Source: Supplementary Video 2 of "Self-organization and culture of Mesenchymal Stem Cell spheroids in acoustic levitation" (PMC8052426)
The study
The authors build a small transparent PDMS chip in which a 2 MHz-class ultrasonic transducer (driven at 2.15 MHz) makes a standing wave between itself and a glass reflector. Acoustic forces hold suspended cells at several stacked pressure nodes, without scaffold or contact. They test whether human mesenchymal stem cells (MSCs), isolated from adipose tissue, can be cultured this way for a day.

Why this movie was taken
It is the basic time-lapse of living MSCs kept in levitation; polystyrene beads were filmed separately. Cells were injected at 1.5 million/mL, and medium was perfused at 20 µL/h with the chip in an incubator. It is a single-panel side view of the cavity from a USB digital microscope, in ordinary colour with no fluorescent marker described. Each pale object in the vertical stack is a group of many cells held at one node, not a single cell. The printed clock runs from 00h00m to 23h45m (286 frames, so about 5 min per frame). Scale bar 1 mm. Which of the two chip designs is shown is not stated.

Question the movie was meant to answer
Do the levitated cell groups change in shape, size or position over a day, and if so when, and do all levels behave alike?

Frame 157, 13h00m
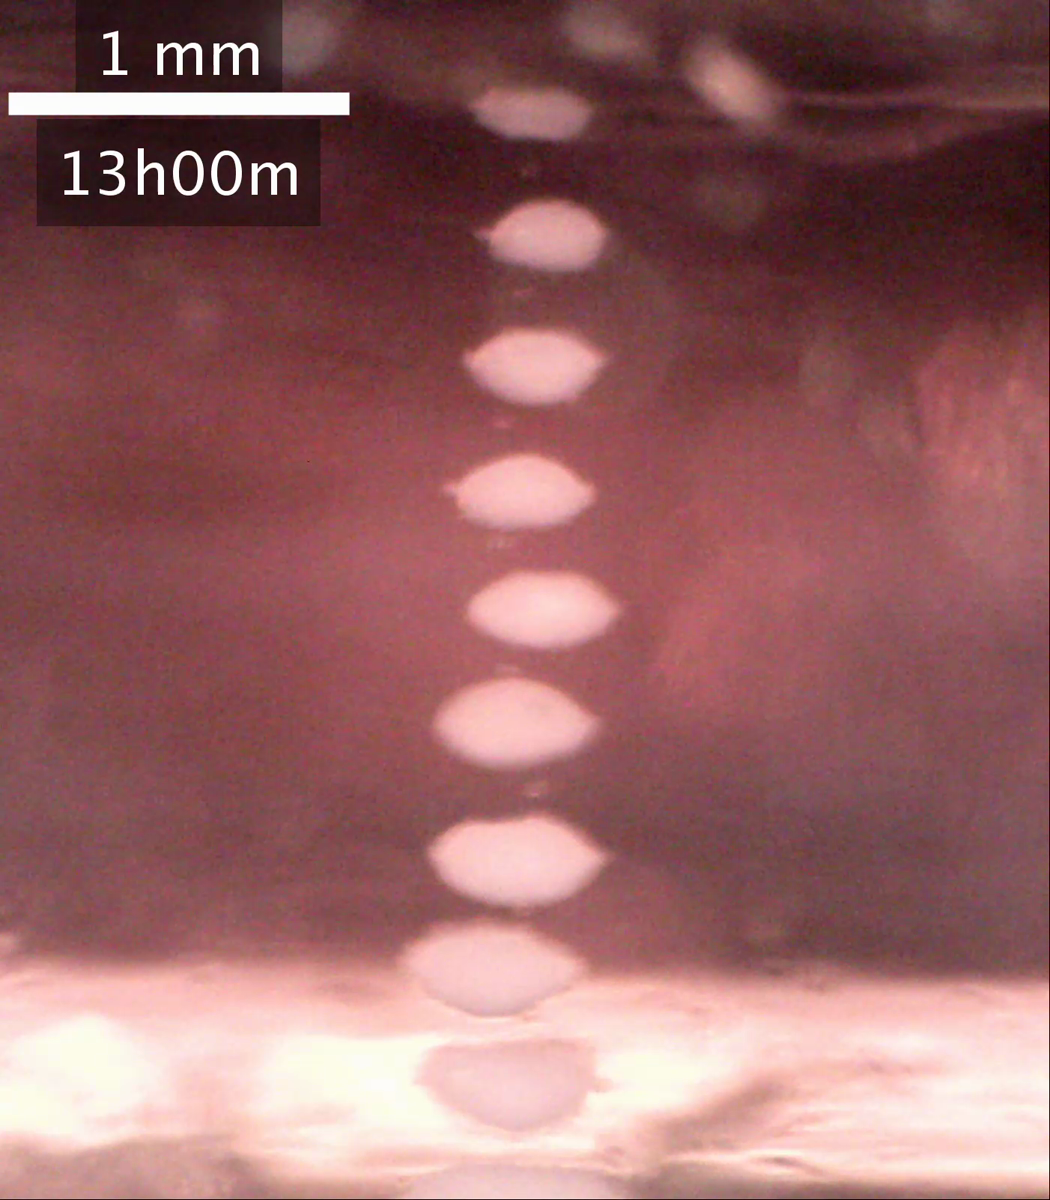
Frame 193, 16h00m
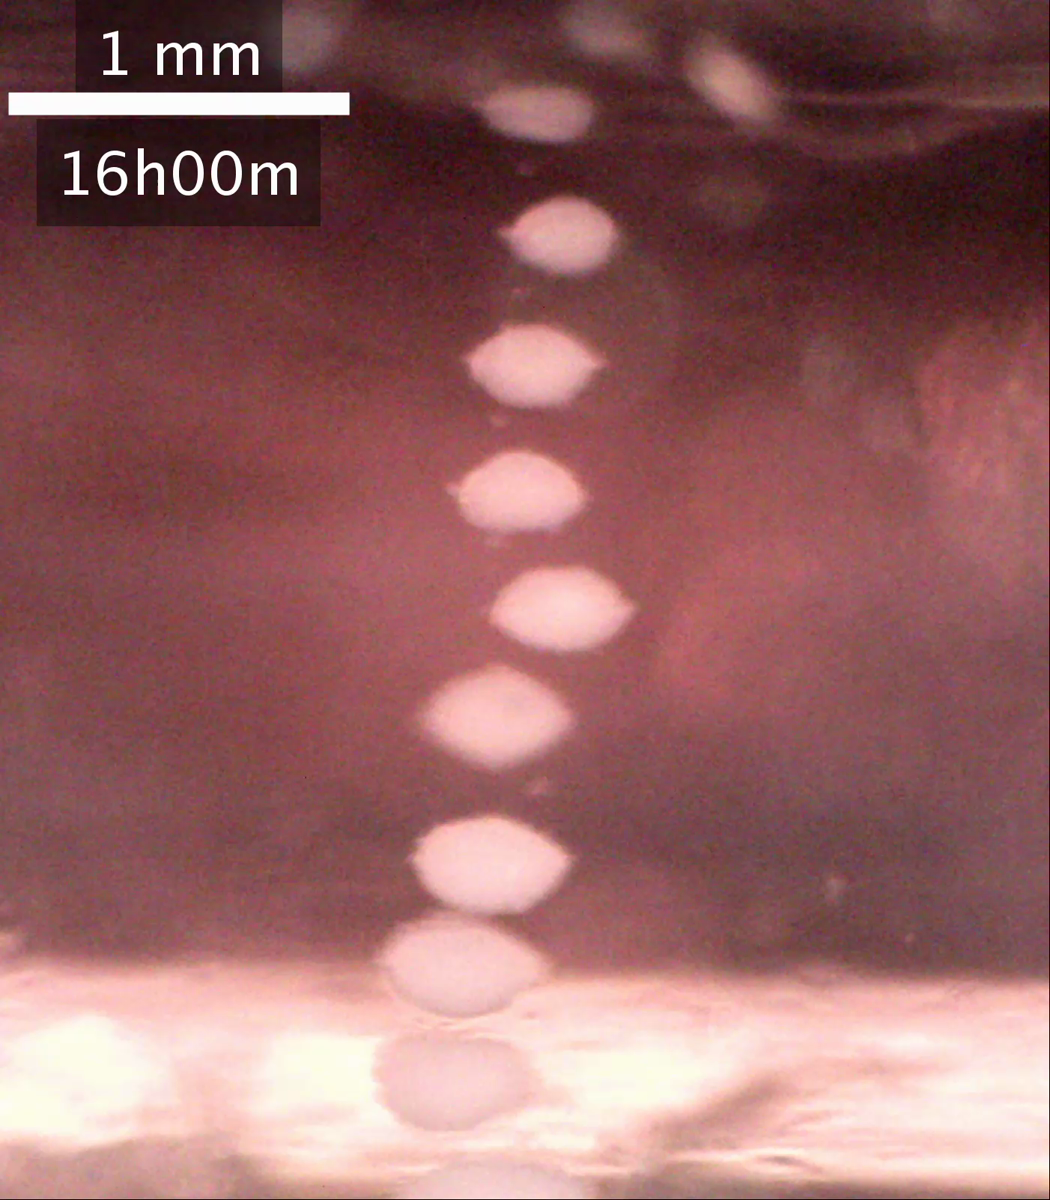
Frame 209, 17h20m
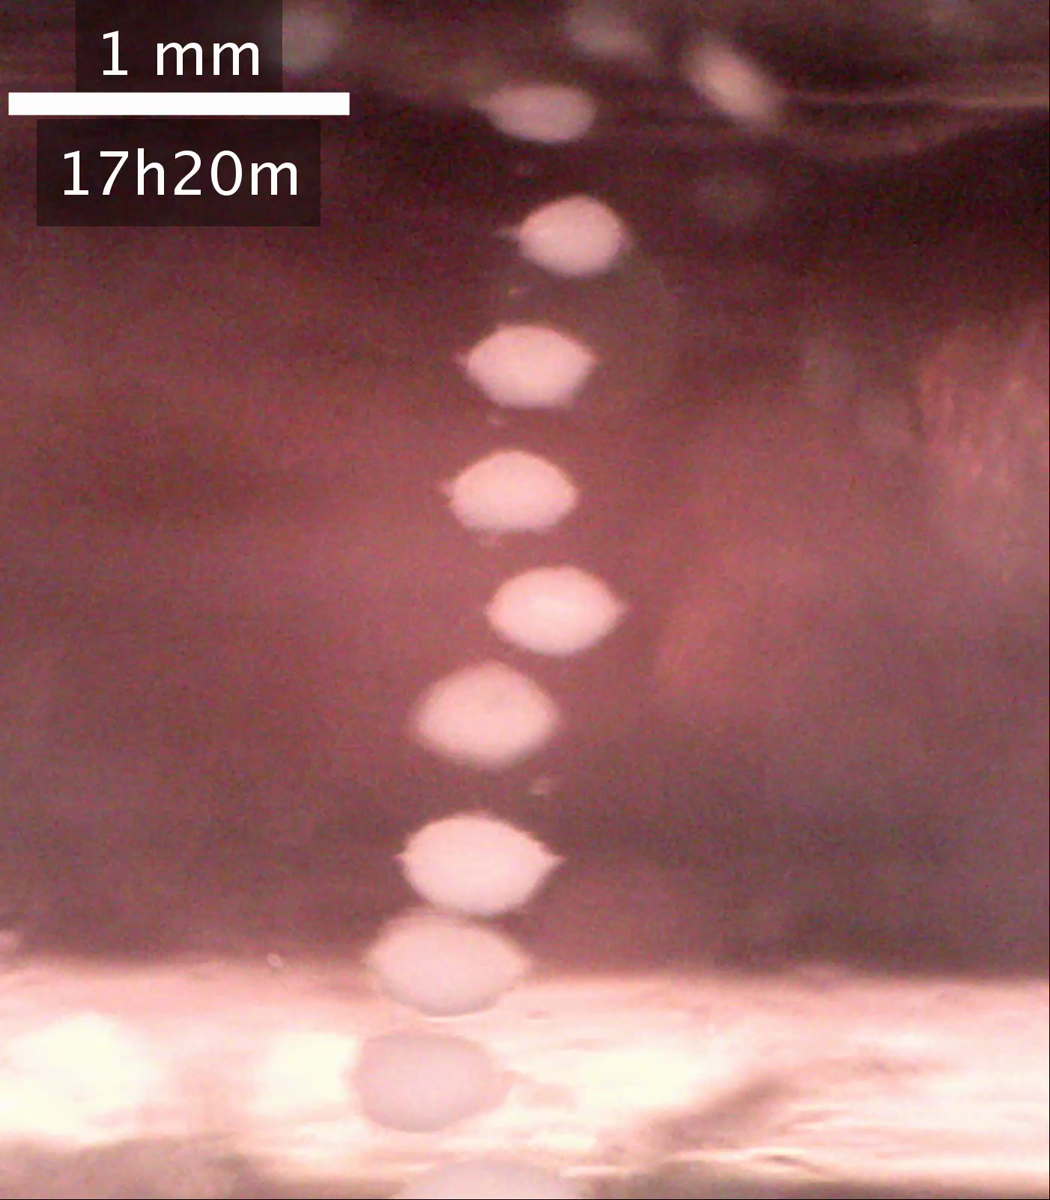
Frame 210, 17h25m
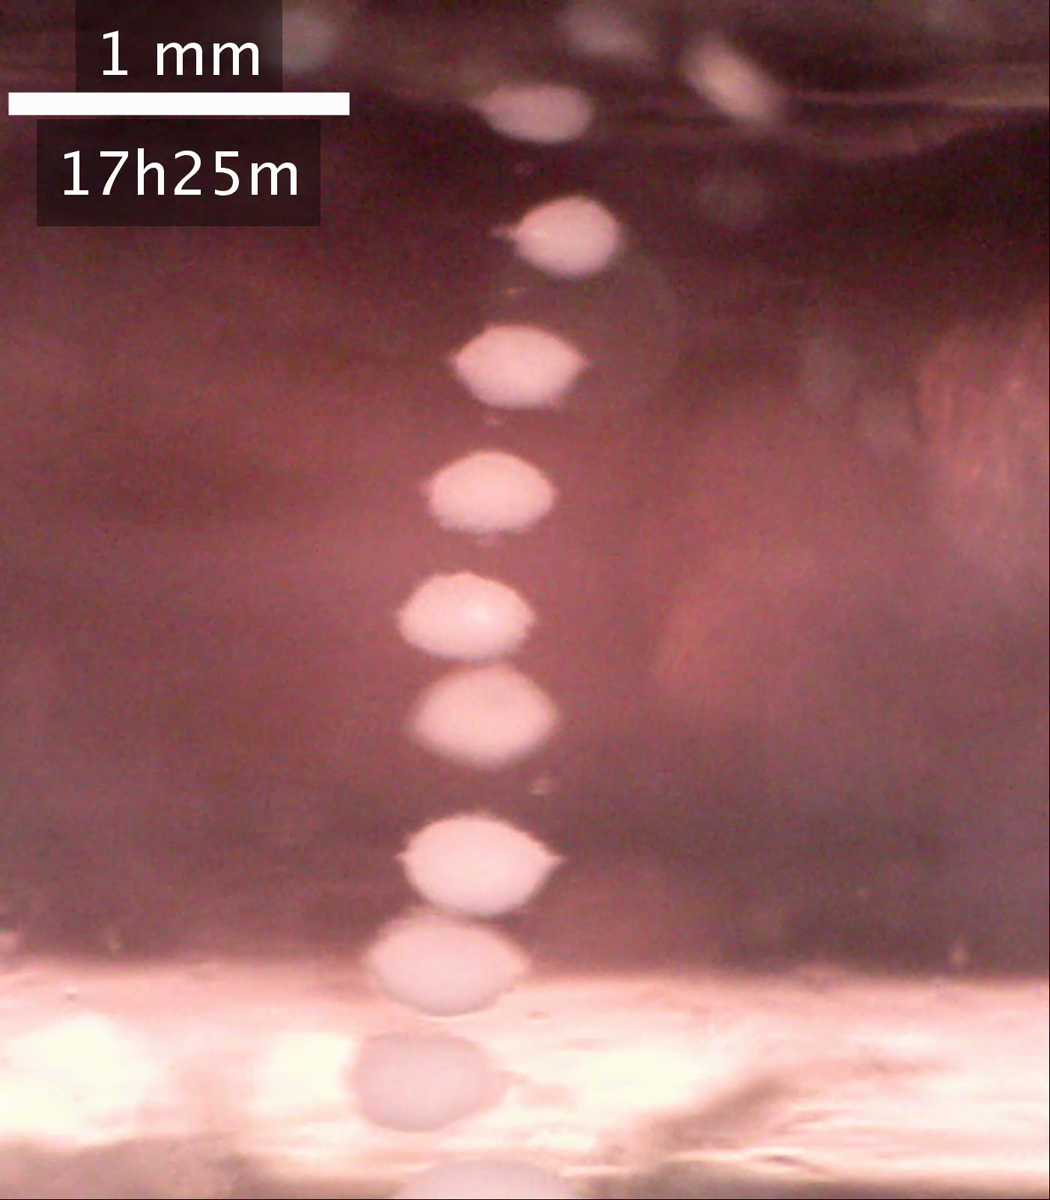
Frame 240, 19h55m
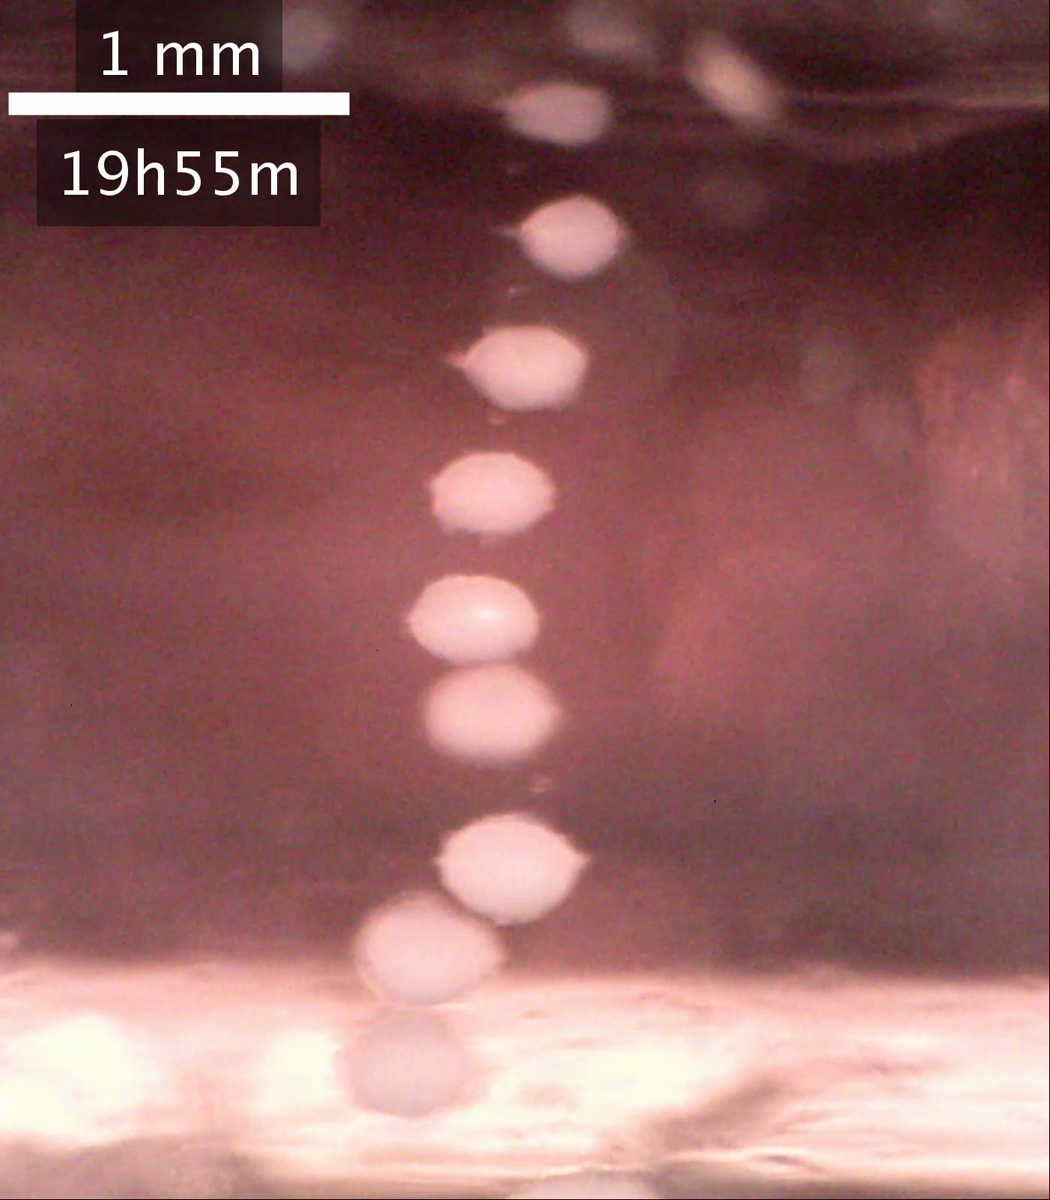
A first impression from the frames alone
Even spacing breaks into close pairs: the sixth and eighth sit high, toward the fifth and seventh. Seen: spacing starts nearly uniform. By the end the fifth and sixth centres are about 0.27 mm apart, the sixth and seventh about 0.45 mm, and the seventh and eighth again about 0.26 mm, while the upper levels keep about 0.36 to 0.38 mm. The fifth-to-seventh distance stays close to two node spacings, so the sixth and eighth are the displaced ones. Both look softer than the fifth and seventh. Inference: alternate levels may have moved in depth within an oblique view, giving a zigzag stack, or they may really have left their node planes through attraction between thick bodies. The earlier notes give the depth reading but not the alternating pattern.

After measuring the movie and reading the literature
Tilted camera may make drifting clusters look paired
In one movie, four sound-levitated cell clusters seem to close up into two pairs, but in both pairs one cluster overlaps the other in the image, which suggests that they slid towards or away from a slightly tilted camera, although a second view that would prove this does not exist.

The test that would settle this, a second view or focus series, does not exist. The pairing is measured; its cause is inferred, for two pairs in one movie.

Human stem-cell sheets held at stacked sound nodes contract into spheroids over a day. Late on, the lower stack looks paired: five with six, seven with eight. The five-six gap falls from 347 to 274 um while six-seven grows from 371 to 437 um. Seven-eight ends near 0.25 mm by hand reading. Gaps 2-3 and 3-4 stay at about 372-388 um.

Two points of the first reading change. The trend starts before frame 157, and the fifth makes a sudden jump at 209-210, 0.26 mm left and 8-9 px down. And fifth and seventh are displaced too: after drift correction both fall 9-12 px while the sixth rises 13 px, so their spacing stays constant because they fall together.

Depth drift in an oblique view is favoured, at about 75%. Lower sheets start as open ellipses and Fig. 1a draws a tilted microscope. In both pairs the upper body appears, by eye, in front of the lower one, clearest for seven over eight. The fifth sharpened as it dropped and the sixth softened as it rose. One speck between six and seven moved little beyond image drift.

Several measurements do not help. Height and focus changed together in only one of three jumps. The seventh fell without sharpening, and the fourth sharpened without moving vertically. Edge width is therefore an imperfect depth gauge, and the argument rests mainly on occlusion and tilt. Tilt is only an upper bound, so the needed depth, at least 0.2-0.3 mm, could be larger. A partial axial shift remains possible.

In the one comparable movie, Video 3, filmed flatter, spheroids also wander sideways but lower gaps stay 45-51.5 px without alternation. That agrees with projection, yet it is one movie.

The source prints the paired layout at 24 h in Fig. 1b, without discussing it in the passages read, and plots only sizes. Its supplement separates axial from transverse trapping. A review describes aggregates moved laterally by frequency sweeps. Five searches named no cross-node pairing.

What is left is small: a measured apparent pairing, probably perspective. When the fifth jumped, levels four, three and two followed by 24, 12 and 3 px, but the seventh's two jumps gave 6 px or less, so coupling between levels is only a lead.

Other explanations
Mixture of depth drift and a sizeable axial shift (about 12%): tilt is only bounded from above, and occlusion shows depth separation without excluding axial movement.
Mainly axial pairing by attraction between thick bodies (about 10%): for, bodies nearly fill the node spacing, other levels respond to jumps, and the seventh's fall lacks a focus change. Against, depth overlap in 2 of 2 pairs, the axial force holds bodies at nodes, and no pairing in 1 of 1 comparable movie (body thickness there not matched by measurement).
Change of the standing wave (about 2%): against, level heights 2-4 and the single speck hold after frame 157.
Segmentation or camera artefact (about 1%): after frame 121 background registers within about 5 px and the pairs show in raw frames.

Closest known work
Nearest opened: PMC8052426 (source): same movie, pairs visible in Fig. 1b but not discussed in passages read. New here: only the measured spacing and the depth reading. PMC6266922 (opened in passages): a levitated chondrocyte aggregate moved laterally by frequency sweeps; same in that lateral position is movable, differs in being driven, with no stack or apparent pairing. PMC7074662 (opened in passages): secondary acoustic force between cells and beads, dependent on angle and distance; not neighbouring nodes. PMC10197840 (listing only): MSC spheroids in a sonic levitation bioreactor. Five searches returned no title or abstract opening naming pairing of spheroids across nodes.

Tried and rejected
The first watershed gave no output; the rerun merged 5 and 6 after frame 210, so widest-row equators split at the neck were used. Seventh equators at 240-248 in a check were contaminated by the eighth; a check limits the window to avoid this. The eighth could not be segmented over the bright floor; first-level centroid ignored (clutter). Specks 4-5, 5-6 and 7-8 could not be followed (search caught body edges), leaving 1 usable speck of 4. The first Video 3 script failed; upper picks in a check include overlay text and are not quoted. Edge width as a depth gauge failed for the fourth and seventh bodies.

